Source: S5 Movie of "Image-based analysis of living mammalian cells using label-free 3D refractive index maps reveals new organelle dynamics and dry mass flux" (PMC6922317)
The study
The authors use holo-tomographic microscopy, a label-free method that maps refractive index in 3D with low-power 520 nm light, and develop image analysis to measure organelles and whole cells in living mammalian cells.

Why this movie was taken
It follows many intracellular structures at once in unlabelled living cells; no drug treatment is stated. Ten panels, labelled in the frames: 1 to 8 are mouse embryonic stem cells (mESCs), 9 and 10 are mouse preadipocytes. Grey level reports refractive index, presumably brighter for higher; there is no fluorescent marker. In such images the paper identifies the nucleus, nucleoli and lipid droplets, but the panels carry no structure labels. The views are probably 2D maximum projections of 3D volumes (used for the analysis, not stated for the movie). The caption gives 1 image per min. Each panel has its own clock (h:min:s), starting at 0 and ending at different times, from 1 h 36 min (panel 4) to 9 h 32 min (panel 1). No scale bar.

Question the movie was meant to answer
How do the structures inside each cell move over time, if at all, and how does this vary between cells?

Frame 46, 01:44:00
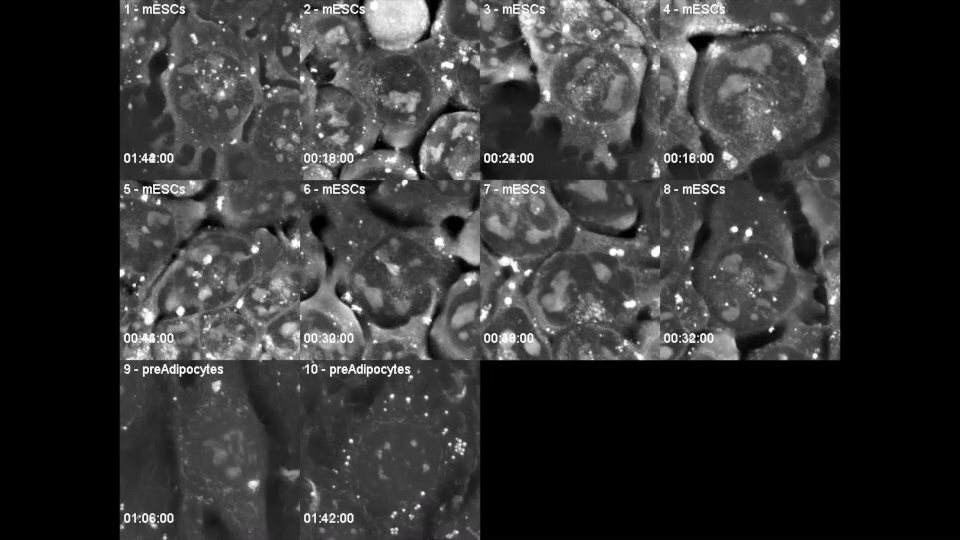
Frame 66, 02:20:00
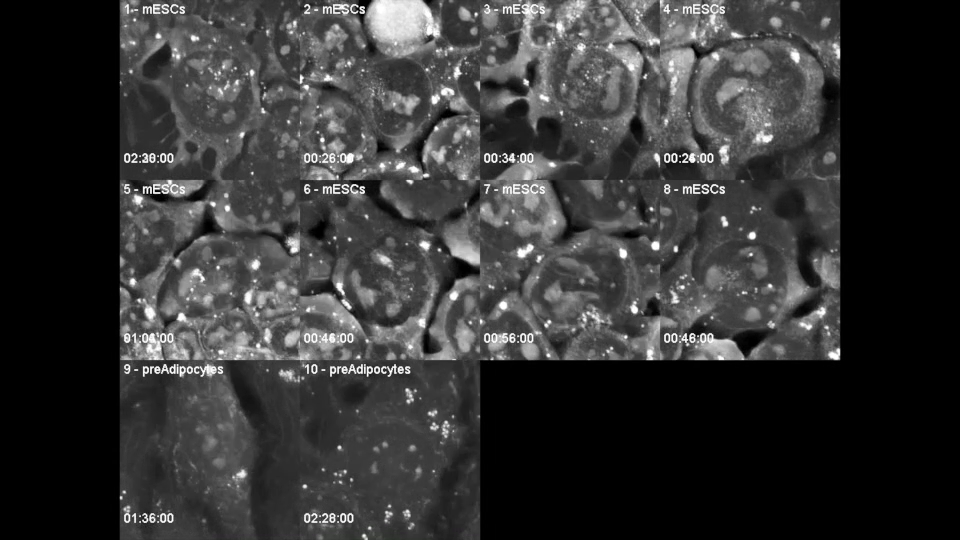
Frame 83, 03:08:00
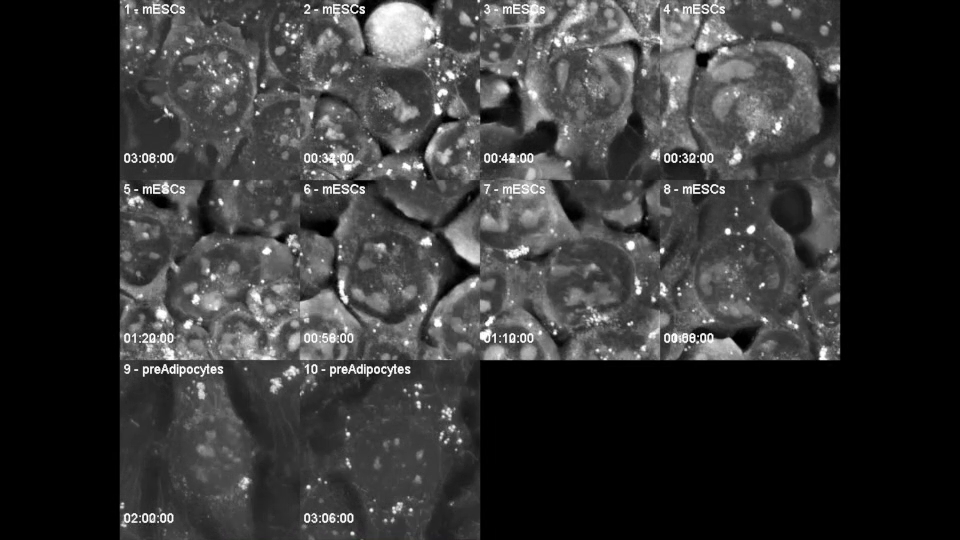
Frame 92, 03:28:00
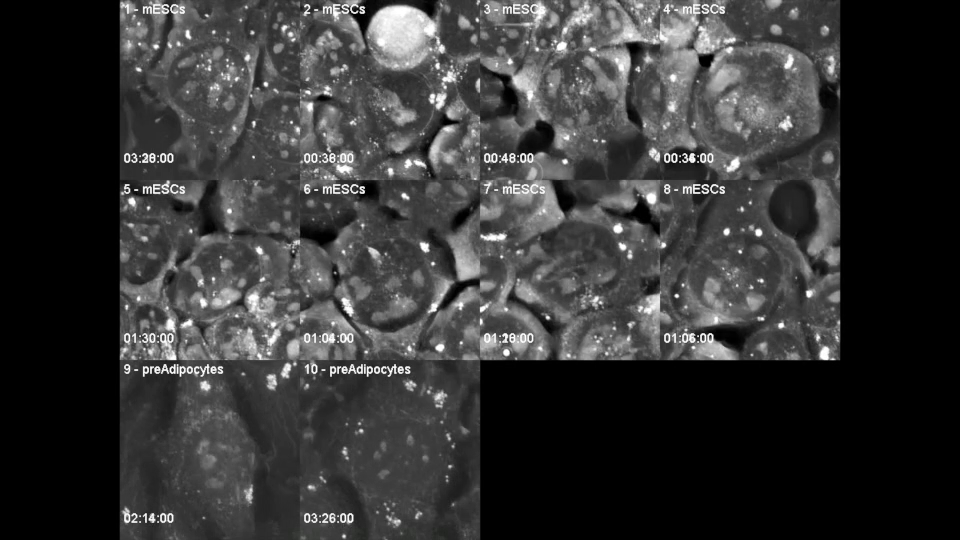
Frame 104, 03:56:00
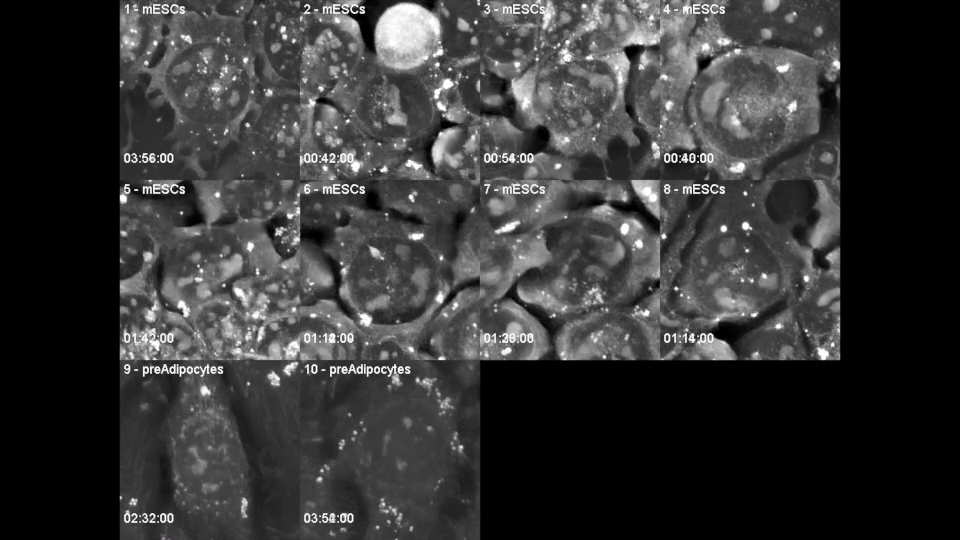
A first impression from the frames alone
Nuclear rotation starts after a quiet period, about 1 to 3 h before each nucleus disassembles. Seen: several nuclei barely turn at first, then start. Panel 8 starts at about 0:32 and loses its nucleus at about 2:46. Panel 7 starts at about 0:40 and loses it at about 3:28. Panel 4 starts at about 0:24 and blurs at about 1:34. Panel 3 starts at about 0:42 and fades at about 2:05. Aligned to nuclear loss rather than movie start, onset falls roughly 70 to 170 min earlier. Panels 3 and 4 slow or stall before the end, while panel 7 turns until about 10 min before. Established: dynein is recruited to nuclear pores in G2 in other cells. Inference: rotation may be a cell-cycle state switched on in G2, not constant jostling. The clips were probably chosen to end at division, so the movie alone cannot prove the link.

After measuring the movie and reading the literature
Nuclei spin before division, as paper already shows
In most of these stem-cell clips the nucleus sits nearly still and then turns mainly one way, by up to about two full turns before division, but the paper already plots this, picked cells that rotate, and filmed two other stem cells that divided with almost no net turning.

The test this idea needs, rotation in unselected cells carrying a cell-cycle marker, cannot be run on these movies, and the nearest substitute came out against an obligatory switch: neither of two stem cells in S1 rotates persistently before mitosis (0 of 2).

The first reader saw stem-cell nuclei rest, then begin to turn one to three hours before they disassemble, and suggested a state switched on in G2. The turning is real. Nuclei were registered from one time point to the next, and the method recovered known rotations. Six of eight stem-cell panels turn further in one direction than random back-and-forth would give. Panels 3 and 4 miss that threshold, although panel 3's long nucleolus visibly makes about half a turn. Panels 5 to 8 total 364 to 748 degrees. Masking central granules or moving the centre does not remove this; finer time steps on these cross-faded frames reduce it by up to about a third, so speeds are approximate.

Turning is faster after onset in six of seven panels followed at two-minute steps. Panel 6 also turns a little early. Onset leads nuclear loss by about one to three hours in the six panels named, as the reader said; panel 1 starts about four hours ahead. Does this show a timer? Longer clips have longer leads, which suggests that clips were cut to begin just before turning. But a permutation control shows that most of that correlation arises whenever onset falls at a similar fraction of each clip, and one of two onset measures favours the reader. Timer and trimming both remain possible. The paper does say that cells showing rotation were cropped.

Late acceleration occurs in four of eight panels; panels 3 and 4 stall early instead. In S1 the two cells net only 54 and 70 degrees in about five hours, and two daughters 26 and 20 degrees in two hours. Quiet daughters fit a G2 switch; barely turning mothers do not, unless it is optional. The S1 cells are isolated and the rotating ones crowded, so context may matter, which is untested.

The source paper already reports organelle spinning before mitosis, with pauses and bursts, stopped only by mitosis, and plots it cell by cell; one trace stays flat for an hour, then climbs about 300 degrees. Dynein loading on nuclear pores in G2 is known in human cells, but nothing here tests it. I conclude: a correct observation, already published, with an unproven mechanism.

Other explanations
1. A G2 switch, e.g. dynein loading on nuclear pores through BICD2. For: 6 of 7 panels faster after onset; hinge leads 69-154 min in 7 of 8 (p1 283); 2 of 2 daughters and 2 of 2 neighbour nuclei nearly still. Against: 0 of 2 S1 cells; early turning in p6; p1 lead 235-283 min; no marker. About 0.25 as main cause; can coexist with the best explanation.
2. Interphase rotation with pauses, caught by selection. For: the paper reports pauses, bursts and durations of 45 min to 10 h, and S10 row 8 rotates hundreds of degrees more than 200 min before mitosis. Against: late acceleration in 4 of 8 panels; still neighbours. About 0.35.
3. Crowding or cell shape. For: S5 mESCs are packed, the S1 pair is isolated and spread. Untested. About 0.3 as a contributor.
4. Drift, crop or tracking artefact. Against: nucleoli visibly circle, synthetic tests pass, mask and centre changes do not remove it. Below 0.03. Late stalls may partly be fading contrast or tilt.

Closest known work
PMC6922317 (source, opened) is nearest: same cells, same rotation, measured and aligned to mitosis. Left over: no onset time or G2 switch is named, and the lack of rotation in S1 is not mentioned.
PMC2850381 (opened at passages): BICD2/RanBP2 bring dynein to the nuclear envelope in G2 in HeLa and U2OS; after dynein depletion nuclei shift 54±4 min before breakdown. Translation, not rotation.
PMC10791920 (opened at passages): cites Nunes et al. 2020 for nuclear rotation in prophase as cells round; Nunes not opened.
PMC6527386 (review, opened at passages): slow cells rotate round nuclei; no link to division in the passages read.
PMC8014196 (opened): no match for rotation.
PMC10140047 (abstract only): CDK1/PLK1 activate BICD2 in G2.

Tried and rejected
Trimming of clips as a shown artefact: withdrawn after the permutation control; a check had used mixed onset readings and gave a correlation of 1.0. Late acceleration as a general rule: rejected, 4 of 8. Four- and eight-min steps: too coarse for fast phases. Panel 1 at 2.3-min steps rounded to zero; rerun at 6 min. Handedness: 7 of 8 net anticlockwise in my tracks, but p1 and p3 are weak and S10 gives p1 and p2 the same sign, so not claimed. Not measured: panels 9 and 10, and the two overlapping lower daughters in S1. Neighbours (2) were followed 60-90 min only. Searches found no direct test of premitotic rotation.

